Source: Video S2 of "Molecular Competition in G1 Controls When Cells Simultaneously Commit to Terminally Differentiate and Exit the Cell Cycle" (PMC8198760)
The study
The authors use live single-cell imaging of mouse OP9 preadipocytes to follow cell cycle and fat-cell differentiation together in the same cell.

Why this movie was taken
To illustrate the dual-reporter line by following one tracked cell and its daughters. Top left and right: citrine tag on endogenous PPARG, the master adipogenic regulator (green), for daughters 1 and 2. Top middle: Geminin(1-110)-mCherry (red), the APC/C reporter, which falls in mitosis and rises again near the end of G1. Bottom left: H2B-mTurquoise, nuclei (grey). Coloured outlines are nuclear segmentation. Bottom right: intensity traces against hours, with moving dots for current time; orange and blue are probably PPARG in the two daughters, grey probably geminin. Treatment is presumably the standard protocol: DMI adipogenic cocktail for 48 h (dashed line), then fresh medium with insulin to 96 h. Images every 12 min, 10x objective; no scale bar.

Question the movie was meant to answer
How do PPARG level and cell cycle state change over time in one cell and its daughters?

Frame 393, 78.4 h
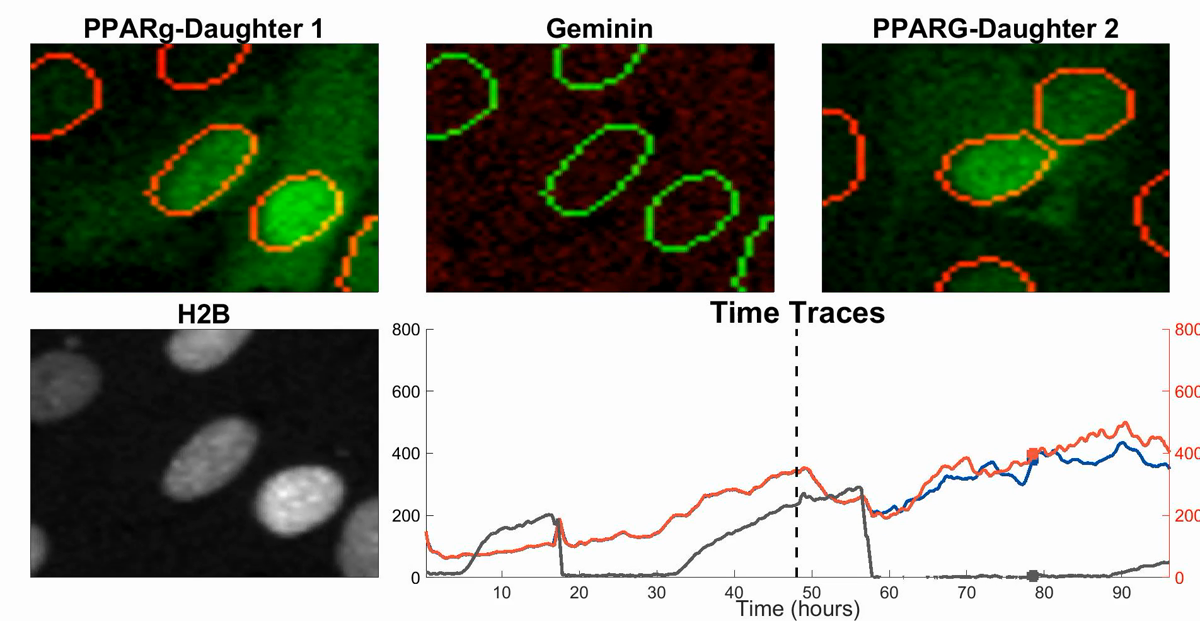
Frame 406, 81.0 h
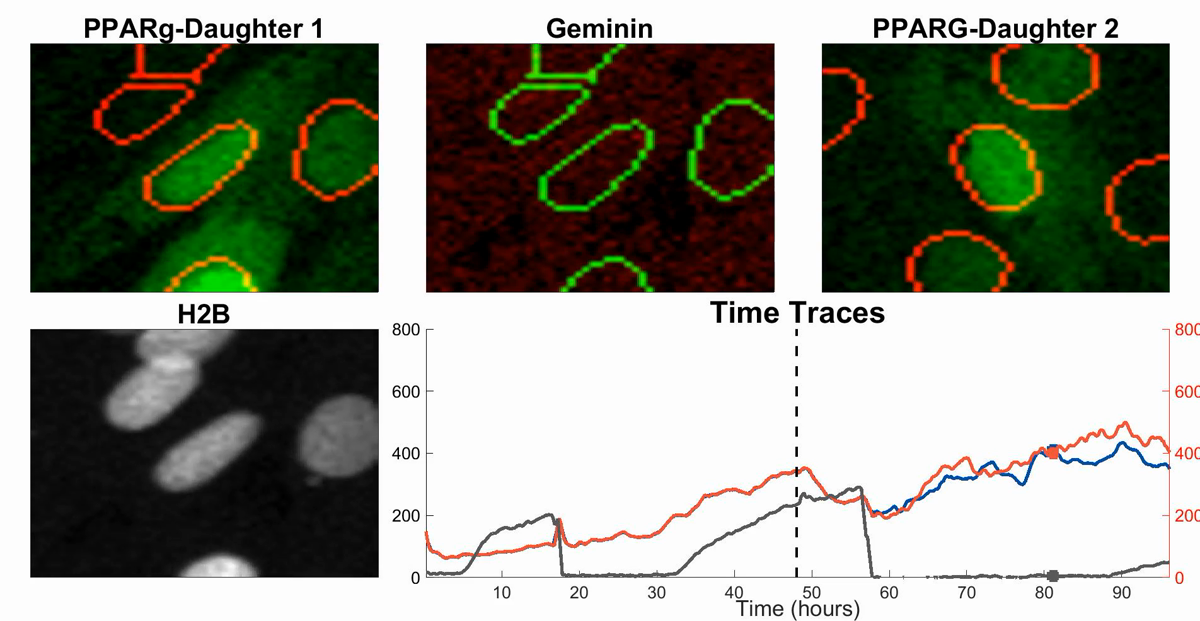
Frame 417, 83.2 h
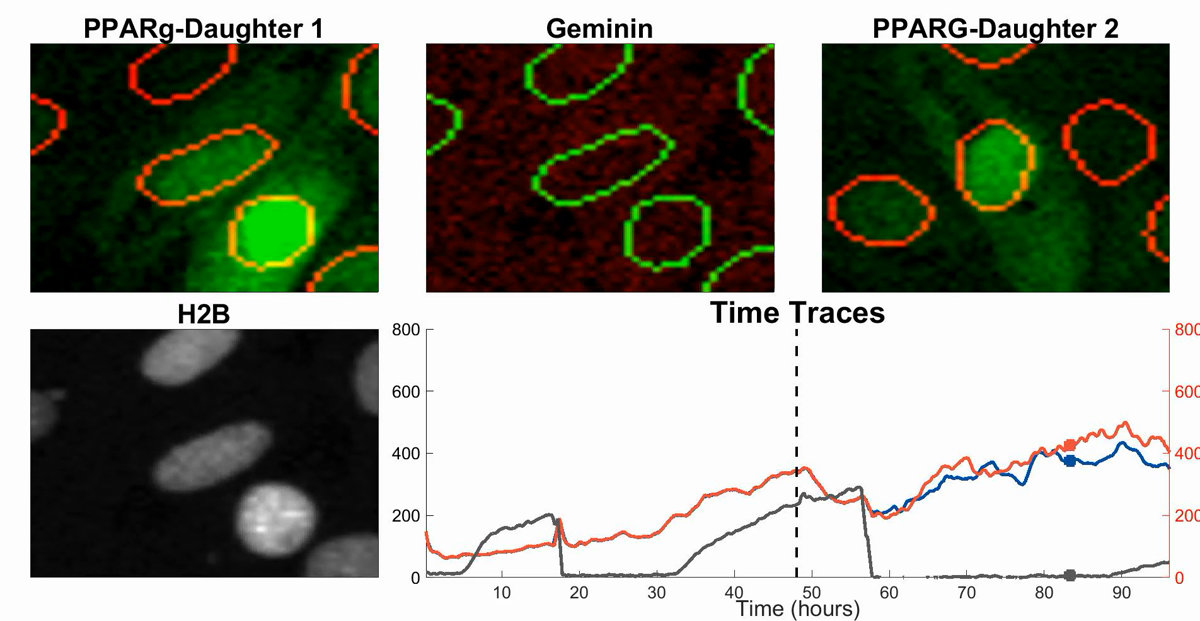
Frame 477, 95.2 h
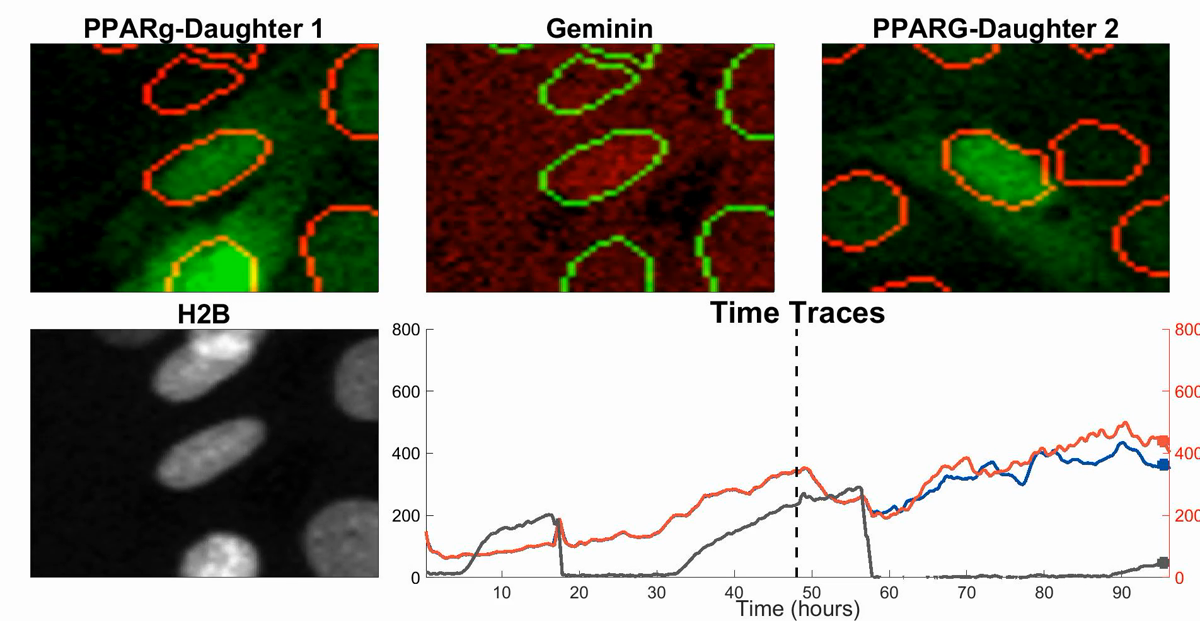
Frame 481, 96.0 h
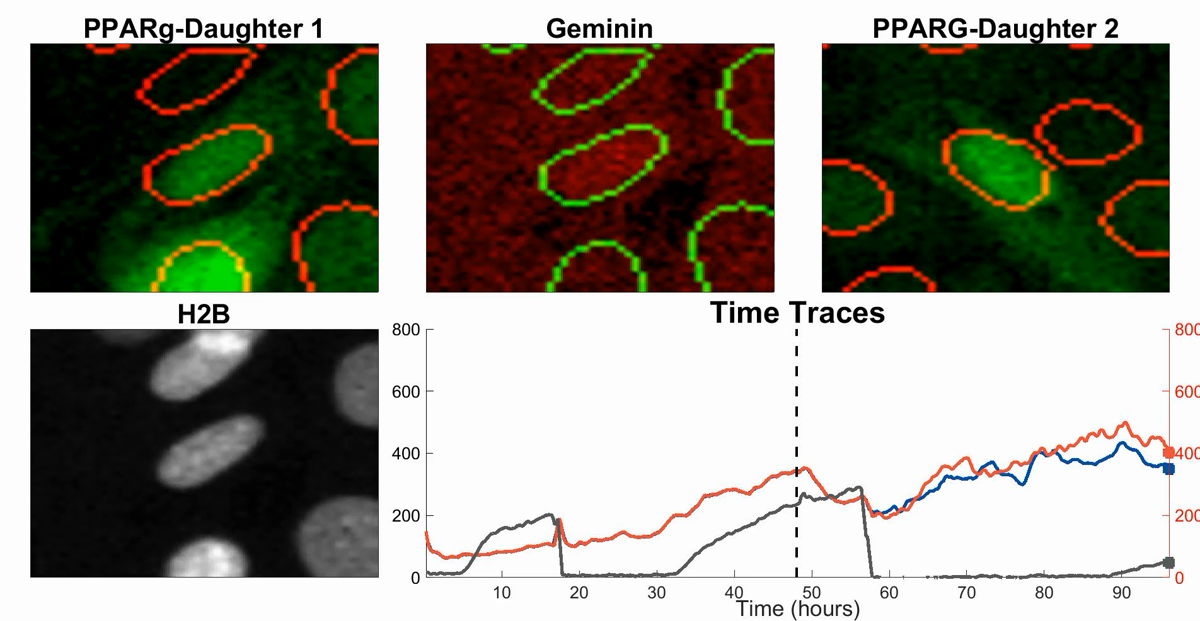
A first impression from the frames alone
Late, slow geminin rise in a cell whose PPARG is above the level at cocktail withdrawal. After about 31 h at background, geminin leaves the baseline near 88-89 h and reaches about 48 units, several times more slowly than at the previous onset, then hardly changes over the last 0.8 h. PPARG is about 350-435 units during this time. This could be hesitant S-phase entry, partial APC/C inhibition without replication (an intermediate state between arrest and cycling), or weakened reporter expression. The trace has gaps early in this phase, possibly values below zero, so baseline drift should be excluded, although the nucleus does stand out from most neighbours.

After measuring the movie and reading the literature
Late, slow return of a cell-cycle reporter
About 31 hours after its last division, one mouse fat-cell precursor with an intermediate level of the fat-cell master regulator slowly turned its cell-cycle reporter back on; a sluggish start of another cycle is the likeliest cause, but filming stopped before that could be tested.

What is missing comes first: nothing in this movie tests S phase, CDK2 activity, the PPARG threshold or the cell's fate. The finding is one event in one cell.

A preadipocyte in adipogenic medium chooses after each division between another cycle and becoming a fat cell. Geminin-mCherry reports this: APC/C-CDH1 destroys it in G1, and it accumulates when APC/C is switched off near S-phase entry. Is daughter 1's faint late signal real, and does it mark a new cycle?

The signal is real. With a local ring subtracted, the nucleus stays at background from the 57 h division to 88.4 h, then climbs to about 46 display units. The same measurement recovers both earlier cycles and matches the plotted trace. Of five nuclei followable to 96 h, this is the only one with a strong rise. Two of four neighbours rise weakly, one from about the same time and to 20 units, so part of the signal may be shared. Citrine bleed-through is unlikely. The rise is 3-4 times slower than at earlier onsets, but it ends a falling series of 31, 22 and 7 units per hour. The suggested stall rests on five frames and cannot be tested.

PPARG is less striking than the first title implies. Daughter 1 matches the blue trace: 387 at onset and 351 near the end, against 338 at withdrawal. A strongly positive neighbour is above about 900. Exceeding one's own earlier level is not crossing a threshold, and thresholds differ between experiments.

I favour late, sluggish re-entry by an uncommitted cell, about 60%. The paper's PPARG-low cells spend up to 40 h in G1 before a third division, while PPARG-high cells rarely exceed 20 h. Small late humps and slower day-3 accumulation are also plotted. Against this, few cells cycle so late, and the signal reached only a sixth of its last peak. The main rival is reporter creep without cycling, seen in several differentiated cells and weakly in the second movie. A late uptick in the percentage of S/G2/M cells in Fig. 6A, B fits either reading. Partial APC/C inhibition, known in CDK4/6-inhibited cells, is possible but not required.

PCNA or EdU, a CDK2 sensor, daughter 2's geminin and imaging past 96 h would decide. What remains is an ordinary-looking single case within the paper's own model.

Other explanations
1. Reporter creep or autofluorescence in a non-cycling cell, ~22%. For: 2 of 4 neighbours rise weakly, one from 87.4 h; the other movie's committed cell drifts; at least 3 differentiated cells in Fig. 2E (row 1 column 2, row 4 columns 1 and 2) and traces in Fig. S3E rise slowly without cycling. Against: the target's slope is ~4x the steepest neighbour's and its onset is sharp.
2. Partial or reversible APC/C inhibition without replication (intermediate state), ~12%. For: slow slope, slowing at 93 h, intermediate PPARG; slow and reversible APC/C inactivation exists in CDK4/6-inhibited cells (PMC7576148). Against: the normal second cycle slowed likewise; no reversal seen; untested.
3. Weaker reporter synthesis at an otherwise normal onset: compatible with the best explanation and not separable from it; onset slopes fall 31, 22, 7.
4. Pure artefact (background, bleed-through, segmentation), ~4%: local ring, negative red-green correlation and stable area oppose it.
About 2% remains for causes not listed.

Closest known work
Nearest: PMC8198760 (source, opened). Same cells, reporters and G1 competition, with 31 h inside its G1 range for PPARG-low cells and small late humps plotted. Left as new: only one cell's onset at 88.4 h with PPARG slightly above its 48-h level, ending undecided. 
PMC7576148 (opened by passages): late entry with slow CDK2 rise and slow, initially reversible APC/C-CDH1 inactivation; differs in needing CDK4/6 inhibition, other cell types, no PPARG. 
PMC9388110 and PMC9721491 (opened by passages): live adipocyte commitment; the passages returned report no late geminin rise. 
PMC8343065 and PMC8836706 (not opened, abstracts only): heterogeneity of re-entry; 3T3-L1 adipocyte proliferation.

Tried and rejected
Background drift as the whole cause: rejected by ring and neighbours, though a shared part remains. Bleed-through: rejected. Final plateau: untestable. Nuclear area as S-phase marker: uninformative. H2B total as DNA content: not used, display brightness steps during arrest. PPARG threshold from neighbours: too few nuclei, one saturated. Gaps in the grey trace are probably values below zero clipped by the axis; the measured baseline there is near 0±3. A first neighbour measurement returned nothing and was rewritten.

